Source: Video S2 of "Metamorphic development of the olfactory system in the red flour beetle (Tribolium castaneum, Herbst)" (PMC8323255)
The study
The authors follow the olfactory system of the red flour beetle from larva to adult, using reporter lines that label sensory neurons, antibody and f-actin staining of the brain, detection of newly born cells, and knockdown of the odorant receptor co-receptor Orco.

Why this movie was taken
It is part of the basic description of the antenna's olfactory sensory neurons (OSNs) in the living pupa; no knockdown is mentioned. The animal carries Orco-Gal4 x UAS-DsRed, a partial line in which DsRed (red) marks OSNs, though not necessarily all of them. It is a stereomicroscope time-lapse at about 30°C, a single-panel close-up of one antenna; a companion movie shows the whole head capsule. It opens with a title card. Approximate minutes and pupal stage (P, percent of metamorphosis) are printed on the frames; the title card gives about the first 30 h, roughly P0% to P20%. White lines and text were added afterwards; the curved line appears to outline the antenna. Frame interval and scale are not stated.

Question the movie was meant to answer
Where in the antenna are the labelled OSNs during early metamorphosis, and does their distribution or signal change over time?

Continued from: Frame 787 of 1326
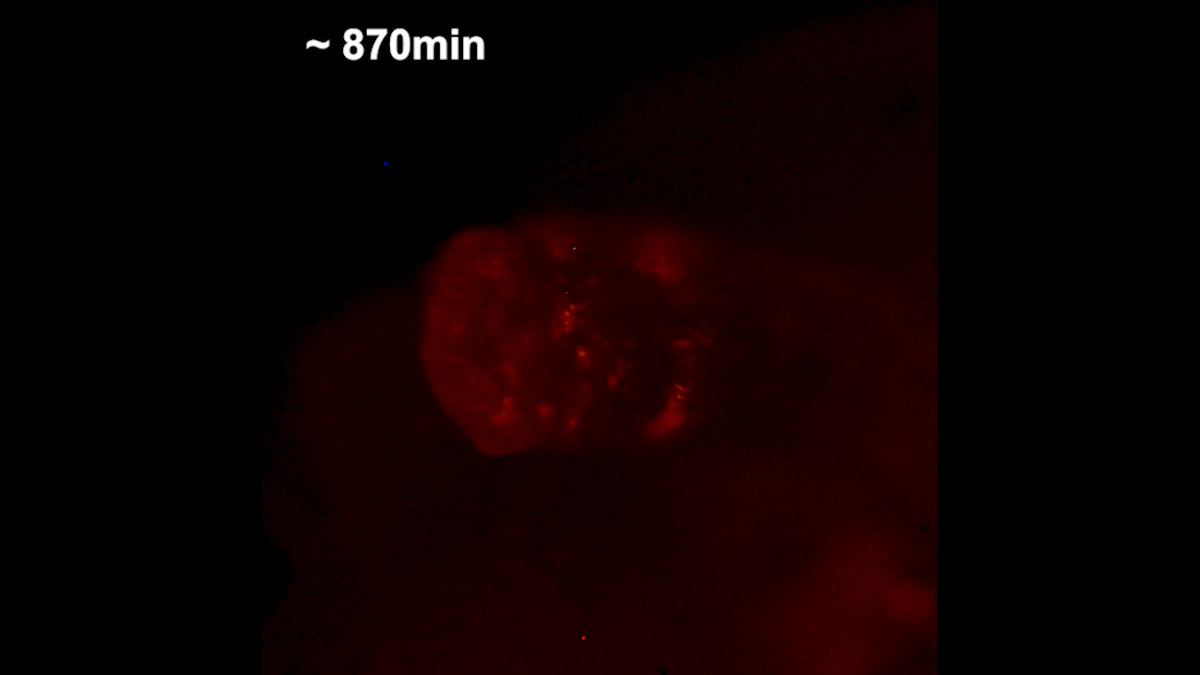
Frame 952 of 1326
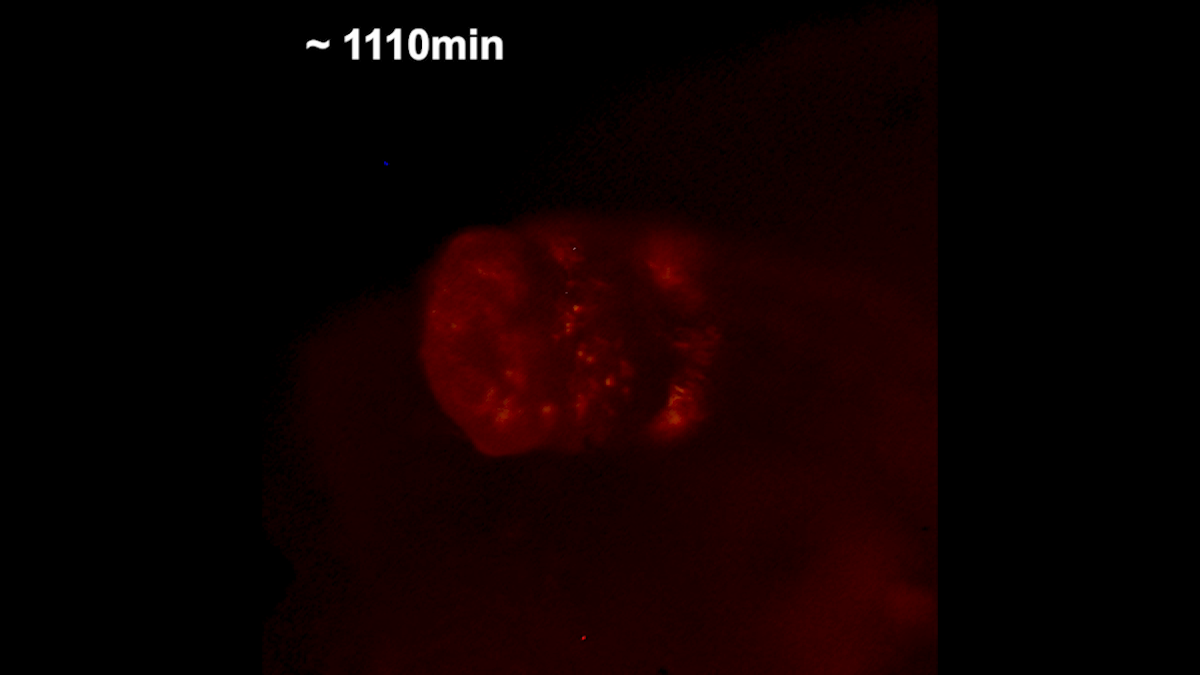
The OSN sets in all three distal annuli are probably still maturing, with more cells or processes reaching visible DsRed levels inside the existing groups. From ~990 min a thin bright line persists in the terminal annulus's upper patch. By ~1110 min its lower patch holds several points, and a few faint ones dot the distal margin, though those need to last. The head beside the antenna does not brighten, so the rise is local to the club.

In the proximal set, the lower marginal patch brightens beside its strokes and the comb gains faint teeth. The blurred patch at the opposite margin develops a fine bright core by ~1110 min, which favours OSNs around a ring over diffuse autofluorescence.

In the middle set, one spot resolves into two from about 990–1035 min. This is more likely neighbouring neurons or processes becoming distinguishable than division, since neurons expressing Orco are normally postmitotic. The shaft proximal to the comb remains without distinct labelled cells.

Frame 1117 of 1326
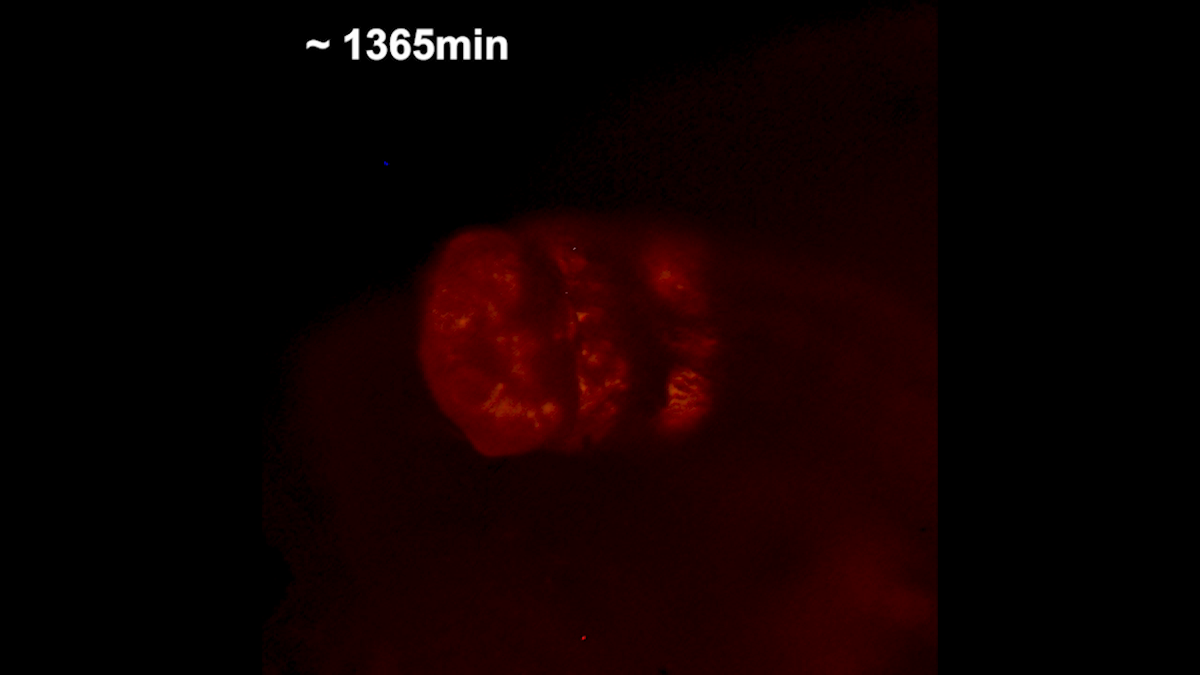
Labelled OSNs are probably filling in all three annuli in parallel: the terminal annulus gains more cells between its existing points, while the middle and proximal sets condense into tighter bands. One of the faint distal-margin points passes its persistence test: it brightens from ~1155 min and is a small cluster by ~1320 min. Further points appear across the terminal annulus's middle from ~1275 min, and its lower patch lengthens into a row with short parallel strokes. The nearby head stays dim, so DsRed is rising locally, probably as more neurons mature rather than by division of labelled cells.

In the proximal set, the marginal strokes multiply into a stack of wavy lines, which fits bundled dendrites, though folded epithelium carrying labelled cells could look similar. The middle set gathers behind a sharp distal edge, and dark gaps now separate all three sets. The gaps do not darken; they stand out because the fields on either side brighten around them. OSNs are therefore differentiating within each annulus and leaving the joints unlabelled, and the movie does not show whether the epidermis also constricts there.

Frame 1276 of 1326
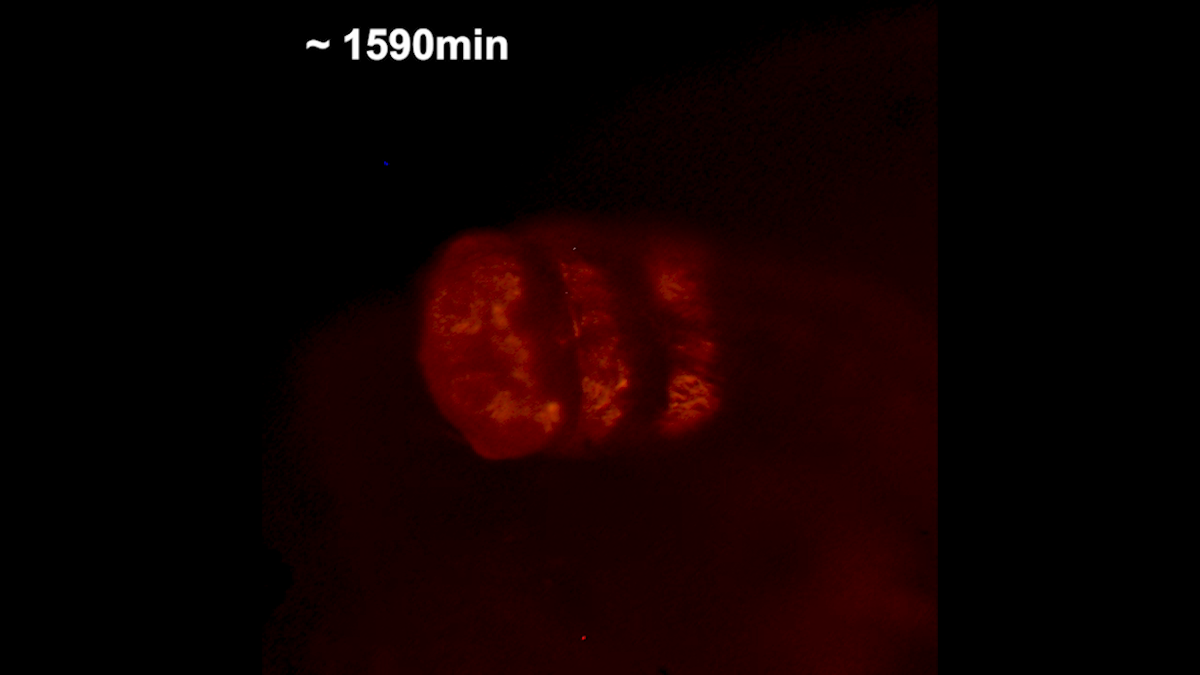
OSNs in all three annuli probably continue to accumulate DsRed, with no set catching up on the others: mean signal rises by about 12% in the terminal annulus and by about 14–18% in the proximal and middle ones from ~1365 to ~1590 min, while the head stays constant. In the terminal annulus, scattered points widen into patches, and by ~1590 min (about P18) these form an irregular chain linking the upper and lower groups. The chain lies toward the annulus's proximal side, as it would if somata cluster below the tip, though somata are not resolved. Its apparent continuity is exaggerated because the display changes hue above a brightness threshold, and the patches are too merged to separate new neurons from existing ones filling with reporter.

The middle set thickens mainly in its lower half. Where the original group lay, a thin line now runs along this annulus's distal edge with a short arm into the gap, perhaps a labelled process. In the proximal set, the wavy stack broadens and its lines increasingly join, which weakens my bundled-dendrite reading and makes labelled cells packed in folded epithelium more plausible. Fine strands emerge in its opposite patch and faint stripes strengthen between the two, supporting a ring of OSNs. The gaps between annuli and the shaft stay dark, so growth remains within established fields.

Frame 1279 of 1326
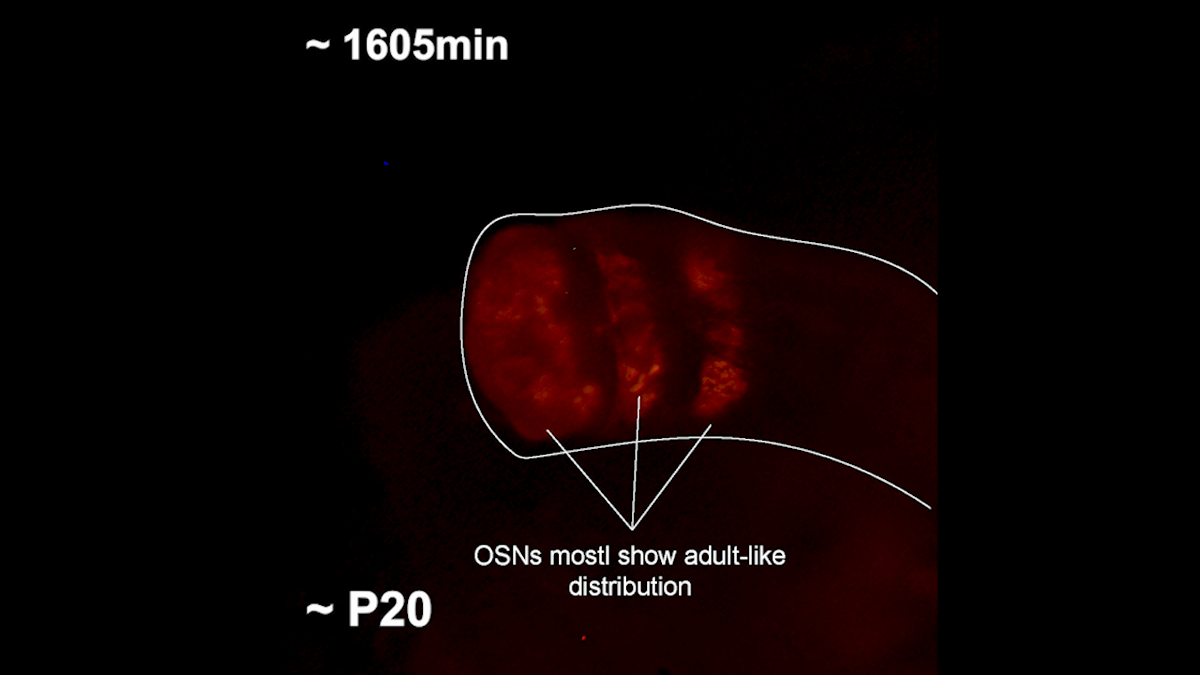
By about P20 the Orco-driver-positive OSNs occupy three separate fields, one in each club annulus, with dark gaps between them and no distinct labelled cells in the shaft. The authors call this distribution mostly adult-like. A few labelled cells at ~0 min have thus become a segmental pattern within about 27 h. It shows where OSNs lie, not that their dendrites, sensilla or odor responses are mature, and the partial driver may miss some.

Between ~1590 and ~1605 min the club, the shaft and the head beside them all shift in the same direction, by roughly a tenth of the club's length, and the club looks about 5% smaller. The pupa or its mount therefore moved and probably tilted, and the OSNs did not migrate. The club and nearby head each dim by about a third within this step, too fast and too widespread for reporter loss, so illumination, focus or image settings changed.

In this dimmer view the terminal chain breaks into separate points, which fits unmerged cells. The proximal stack now resembles an irregular mesh, which further weakens the parallel-dendrite reading and favours packed cells.

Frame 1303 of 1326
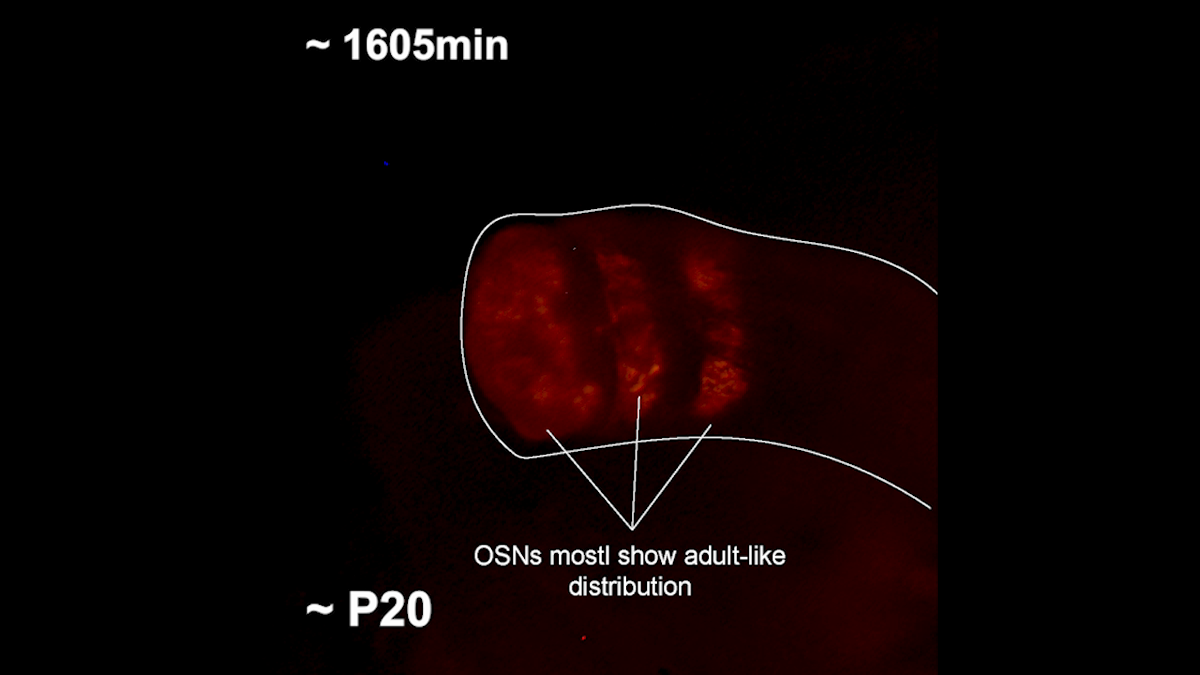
The OSNs show no developmental change here: the clock stays at ~1605 min and the three labelled fields keep the same shape, place and texture, so this is a held image. It cannot show whether OSN differentiation has slowed or finished by P20, nor whether the last dimming would have recovered.

The held view does show that the three annuli are not equivalent. The proximal and middle fields are compact bands, each with its sharpest, brightest mesh near the same antennal margin, while the terminal field is broad and diffuse with scattered points. The adult antenna differs in the same way: segments 9 and 10 each carry about 14–16 basiconic sensilla in one ring at the distal edge, whereas segment 11 carries about 25 plus some 87 hair-like sensilla with a single OSN each (PMC5067906). The broad terminal field is therefore what that sensillum pattern predicts and need not mean that its OSNs are less advanced. The shared bright margin could reflect more labelled cells on that side or simply the part of each ring in focus.

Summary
During early pupation the beetle builds its adult olfactory club as OSNs become visible in segmental fields. At ~0 min the distal antenna already held a small, bright Orco-driver-positive group and a few very faint points, so the driver had switched on before pupation. Whether these first neurons were larval or early adult is unresolved. From the first hours, fixed points just proximal to the group and in the terminal part gained contrast, and a proximal arc joined them from ~300 min. The original group lost its sharp form by ~525 min, but from ~345 min its total signal held nearly level while finer structures appeared there. By ~780–855 min (about P10) labelled OSNs lay in all three distal annuli. All three fields then brightened in parallel while the gaps between them and the shaft stayed dim, so by ~1365 min the fields stood clearly apart. The final layout (~1605 min, P20) kept these fields. Local differentiation explains this better than migration, since points brightened in place. Wiring and odor responses were not tested.

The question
The movie answers the question clearly for regional distribution but only partly for signal and cell number. Labelled OSNs lie in the distal antenna throughout: one bright group with faint points at ~0 min (frame 127), added points and a proximal arc by ~525 min (frame 517), all three club annuli by ~855 min (frame 739), separated fields by ~1365 min (frame 1117) and a mostly adult-like layout at ~1605 min (frames 1279–1303). Club signal rises from ~500 min while the nearby head does not brighten. Early dimming is partly imaging, and the final one-third loss affects club and nearby head alike as the specimen moves. In the companion whole-head movie the authors mark OSNs in all three annuli already at ~P0, so the late appearance of some sets here may reflect detection or staging. Merged, out-of-focus cells prevent counting, the driver labels only about half of the antennal Orco neurons (PMC5067906), and this is one antenna.

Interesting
1. The three annuli fill in parallel but end with different layouts: compact bands in the middle and proximal annuli, a broad scattered field in the terminal one. This resembles the adult sensilla, single rings on segments 9 and 10 and many hair-like olfactory sensilla on segment 11 (PMC5067906). Sensillum pattern may already be set when OSNs become visible. Confidence is moderate, because depth and curvature hide cells. Staged confocal stacks with Orco in situ hybridisation and a neuronal marker would test it.

2. The original group's peak falls by ~525 min, while its total signal levels off and a short row is clear by ~840 min in the same place. Early neurons may persist and extend processes, be joined by new ones, or be partly replaced. Confidence in the change is high, but in any one fate low. Photoconvertible labelling before pupation, with a cell-death marker, would separate them.

3. The proximal set's short strokes become a wavy stack and then an irregular mesh, brightest near one margin, as in the middle set. OSNs may be packing in folded epithelium. Confidence is low to moderate, since focus could favour that margin. Membrane and f-actin labelling, imaged around the whole circumference and compared with adult sensilla maps, would test it.

